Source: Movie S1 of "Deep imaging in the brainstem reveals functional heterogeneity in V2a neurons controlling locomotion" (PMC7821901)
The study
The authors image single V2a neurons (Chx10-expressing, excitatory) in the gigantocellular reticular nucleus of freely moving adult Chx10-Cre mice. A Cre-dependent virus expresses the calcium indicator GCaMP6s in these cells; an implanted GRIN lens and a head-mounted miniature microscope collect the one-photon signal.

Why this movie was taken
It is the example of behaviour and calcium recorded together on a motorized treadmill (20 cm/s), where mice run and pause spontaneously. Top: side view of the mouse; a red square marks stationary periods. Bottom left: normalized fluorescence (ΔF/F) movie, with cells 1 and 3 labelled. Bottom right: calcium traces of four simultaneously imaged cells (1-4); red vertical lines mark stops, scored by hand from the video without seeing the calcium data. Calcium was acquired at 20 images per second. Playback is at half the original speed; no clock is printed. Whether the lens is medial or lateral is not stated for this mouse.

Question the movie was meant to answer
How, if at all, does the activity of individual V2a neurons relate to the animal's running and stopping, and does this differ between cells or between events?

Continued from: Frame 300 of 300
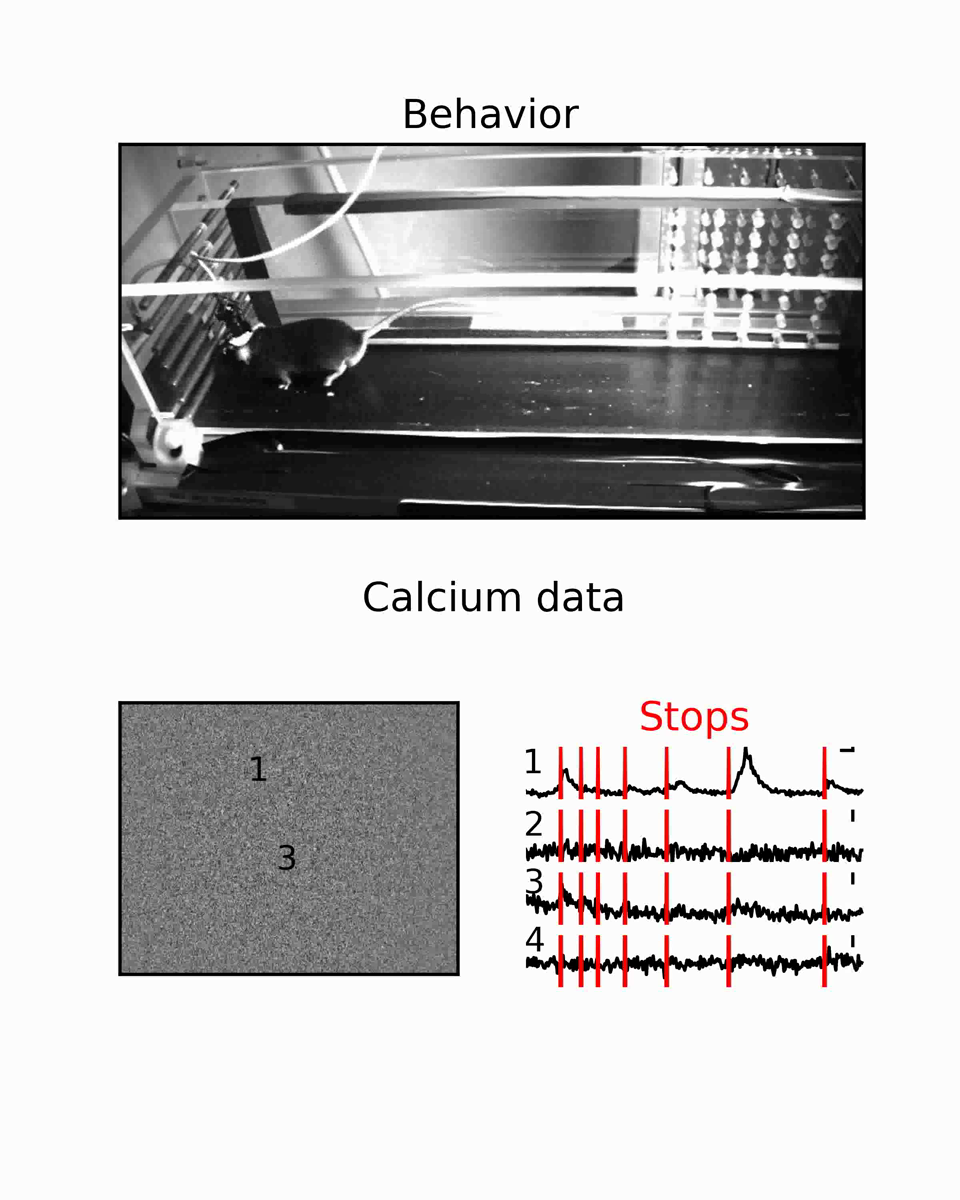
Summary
V2a neurons of the gigantocellular reticular nucleus excite downstream targets, including spinal circuits. In other studies, activating many of them together halts locomotion through inhibition of locomotor circuits [PMC8715053]. With no clock shown, times are frame numbers.

The mouse alternated stepping with seven scored stops, at frames 32, 50, 65, 89, 126, 181 and 266, and one clear unscored halt (137–145). At halts its limbs nearly held their posture while the belt carried it backward. The stationary marker stays on for five frames at every stop, so it marks the onset of a pause and not its length. Limbs stayed still about 5 to 22 frames.

Cell 1 was near baseline during sustained running. It burst at the first stop and was already climbing as that stop was scored. The second and third stops drew no clear response, and the fourth a weak one (about 30% of the first peak). The fifth drew a small immediate rise, followed by a larger one that peaked at 137 as the unscored halt began. The strongest burst started about five frames after the sixth stop, peaked near 197 with a bright local spot, then largely decayed by 218 as stepping resumed. A rise about half the first began with the seventh. Cell 3 rose at the first stop and modestly at the sixth. Cell 4 may have risen at the seventh, and cell 2 showed no consistent response.

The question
Partly answered. Cell 1's calcium is related to stopping and not to stepping or running speed: it rises at the first, fourth, fifth, sixth and seventh stops (frames 35, 93, 127, 197, 272) and at an unscored halt (137), and stays near baseline during vigorous running (82, 240). The relationship differs between events, since cell 1 gives no clear response at the second and third stops (56, 74) and ranges about fivefold among the others. It also differs between cells, because cells 2 and 4 do not share cell 1's bursts and cell 3 joins clearly only at the first stop.

Seven scored stops in one mouse cannot show how common this pattern is. GCaMP6s lag and hand scoring also prevent separating a cause of stopping from a report of it.

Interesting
Cell 1's timing changes between halts. Its calcium climbs before or with the first, fifth and seventh scored stops and within a few frames of the fourth, but only about five frames after the sixth. It might help start some stops and hold others, or simply follow posture. Confidence is moderate for the timing, low for the role. Spike recordings aligned to tracked limb movement would test the order, and brief silencing would test causality.

Cell 1's calcium turns down before the hindlimb swings again in the first, sixth and seventh pauses, having lost about 40% before the first swing in the first and sixth (frames 42 and 204). Withdrawal of a holding signal could permit stepping, but a short burst at stop onset or a report of the pause would look similar. Confidence is moderate for the order, low for the meaning. Prolonging the activity of stop-active V2a neurons should delay restarts if they hold stepping off.

Cell 1 rises into a halt that was not scored (133–145), when the mouse stood with an arched back and lowered head. This shows the cell following the animal's pausing rather than the scoring, or else that posture. Pause length does not set the response, since the first, second and fourth pauses were about equally long. Confidence is moderate that the halt is real, low for what the cell encodes. Pose tracking over many trials, including self-paced walking without a moving belt, could separate these.

